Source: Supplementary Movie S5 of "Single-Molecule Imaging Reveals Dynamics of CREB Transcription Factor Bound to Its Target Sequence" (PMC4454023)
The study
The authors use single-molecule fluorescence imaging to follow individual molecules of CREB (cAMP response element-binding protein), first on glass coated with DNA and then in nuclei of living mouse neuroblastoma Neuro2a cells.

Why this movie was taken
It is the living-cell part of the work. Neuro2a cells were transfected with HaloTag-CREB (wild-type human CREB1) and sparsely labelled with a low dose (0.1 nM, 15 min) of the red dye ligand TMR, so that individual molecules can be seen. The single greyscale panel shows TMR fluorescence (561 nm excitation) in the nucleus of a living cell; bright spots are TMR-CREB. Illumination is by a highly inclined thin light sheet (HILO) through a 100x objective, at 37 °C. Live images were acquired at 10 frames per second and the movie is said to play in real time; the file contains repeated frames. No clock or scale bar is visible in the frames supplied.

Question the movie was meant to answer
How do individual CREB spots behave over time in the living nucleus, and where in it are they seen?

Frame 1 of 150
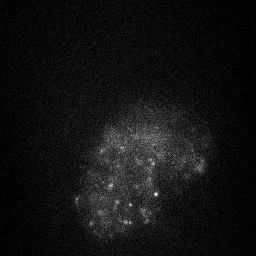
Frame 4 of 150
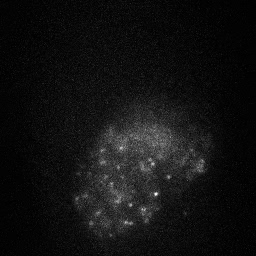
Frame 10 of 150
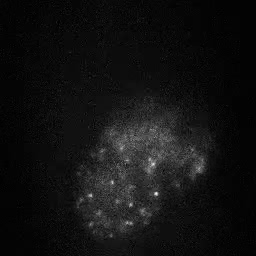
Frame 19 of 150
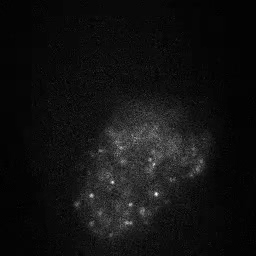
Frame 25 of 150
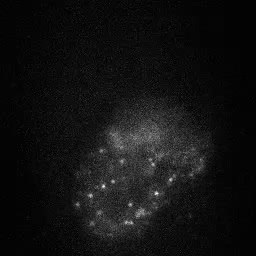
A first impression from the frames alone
The late interior cloud returns to a place that held diffuse CREB patches at least twice before. The notes treat the cloud of frames 125-149 as a late event. Diffuse CREB patches lie in nearly the same place, beside the same steady molecule, at about frames 4-17, again at frames 49-58 (with a brief bright core at 55-58), faintly at 98-102, and from 119 to the end. Between these times the place is nearly empty while the steady molecule stays compact. The frames therefore show a broader than point-like signal recurring beside one anchor. I infer a fixed nuclear microenvironment that slows or repeatedly rebinds CREB, such as a cluster of sites or a coactivator-rich zone, that visibly fills only at times. With so few molecules labelled, each filling may come from only a few TMR-CREB molecules. A fixed out-of-focus layer crossed by molecules is the main alternative.

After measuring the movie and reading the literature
Hazy CREB patch flickers near one steady molecule
In one five-second movie of one living nucleus, a blurry patch of the gene-control protein CREB brightens strongly three times in nearly the same place beside a steady molecule, one of only three or four such places found, but one movie cannot tell a special zone from chance or blur.

What cannot be tested comes first. There is one live-cell movie, of one nucleus, about five seconds long, with no NLS-only or DNA-binding mutant movie, second plane or faster exposure. The cause of the patch is therefore open.

The observation itself is real. Just below and left of a steady molecule, broad fluorescence is raised at the start, peaks near frames 52-58 with a sharp core, almost vanishes at 67-82, is weak at 91-103 and climbs from 113 to the end. The excess is worth roughly two to seven single spots. The steady spots do not drift and whole-frame brightness runs the other way. Two details need correcting: frames 22-46 are dimmer, not empty, and the weak patch of 91-103 sits several pixels lower.

Is recurrence special? Small rises are not: most random places in this nucleus show as many (64-81%). Large rises are less common. At 2.5 spot equivalents this place has three, matched at only 0.8-1.5% of random places, and it is the largest of three or four such regions in the nucleus. Injected recurring patches were recognised at 34-36 of 40 places, so the test can see the effect. Against this, the place was chosen because it looked striking, and among about 98 tiles a top-1% place is expected. Randomising patch positions gave equally crowded sites in 6-63% of trials, depending on the null. Scaling to each place's own range gave 22-34%. The other six persistent spots do not gather patches, and sharp short-lived spots are not unusually common here before the late event.

The late patch changes its pattern in about 0.3 s, unlike an injected static blur, so I infer several moving or exchanging molecules at that time. The earlier fillings are not resolved this way. Slowed molecules in a zone and defocused or motion-blurred molecules look alike here; moving factors are known to blur.

The source paper reports compact CREB spots returning to a few hot points over 120 s. Its Figure 4a, which shows the same nucleus, pictures a faint patch below the same close pair without comment. It does not report recurrence of diffuse signal; its supplementary figures do not either. Clustered or locally rebinding transcription factors are known for Sox2, SRF and Gal4. I judge chance crowding most likely (55%), a fixed zone possible (25%), and a fixed out-of-focus layer next (15%).

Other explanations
(1) Fixed microenvironment that slows or rebinds CREB: about 25%. For: large fillings recur here more than at 98-99% of random places; the paper's hot points of about 1.2 micron also have frequent spots around them. Against: not significant after allowing for choice of site in most nulls; transient compact spots within 7 px number 11 (85th percentile), only 5 before frame 113 (54th percentile), so repeated sharp binding is not concentrated here; only two large fillings before frame 113. (2) A fixed out-of-focus source or layer: about 15%. For: width 3-4 px against 1.2 px for sharp spots; before the late event the texture does not decorrelate clearly (early lag 1-5 0.72 to 0.37), which cannot exclude it. Against: the late texture does decorrelate (0.51, 0.33, 0.02, -0.33, -0.48), while injected static blurs, placed elsewhere and without added noise, stay at 0.59 or more; spots inside the patch change. This argues against one static emitter only for the late event, not against several moving defocused molecules. (3) Drift, lamp or compression: about 5%. Against: anchors stay put; patch anticorrelates with whole-frame brightness (-0.46); it lasts many images. S1 has smaller broad fluctuation (max 0.037 of spot amplitude against 0.079), but S3 has larger (0.20), with a very low spot reference that makes it a poor comparator.

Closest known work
Nearest, opened: PMC4454023 (source). Same: CREB returns to restricted places, same nucleus in Fig 4a. Differs: compact spots over 120 s, not diffuse patches. Left as new: only that broad signal at one site beside a steady spot strongly rises three times in 5 s. Others opened in passages: PMC11565389 (same group's protocol, citing Atsumi 2024 on repetitive CREB-DNA interactions predetermined by CBP; I could not open that paper; no diffuse patches in the passages read). PMC4381973: stable Sox2 sites cluster in 3D; says site distribution cannot be inferred simply from wide-field fluctuations. PMC4095940: moving factors appear as motion blur, bound ones as sharp spots; P-TEFb explores locally. PMC9090491: SRF long-bound clusters, 2-10 per nucleus, polymerase link not proved. PMC10287935: Gal4 clusters overlap GAL loci in yeast. Not opened, search abstracts only: PMC11691696, PMC11042322 (fly transcription factor clusters or hubs).

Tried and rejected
My first version said recurrence here is ordinary; that holds only for small fillings, and checks made me narrow it. Episode counts on band-pass maps: 13-58 separate regions with at least two; single-window maxima of 3 on the raw band-pass were matched in 5-18% of windows, and spot-removed maxima in 25-52%, weaker evidence than the window means (0-1.1%). Rules scaled to each place's own range: target 3, matched at 22-34% of places. Gaussian fits were captured by the anchor. Texture correlation is confounded by fixed gradients: background 0.3-0.5, and 0.79 at lag 1 in the empty interval, so only the late decorrelation is used. Anchor-association test was null for the other 6 anchors. Eight literature searches gave no description of recurring diffuse CREB patches.

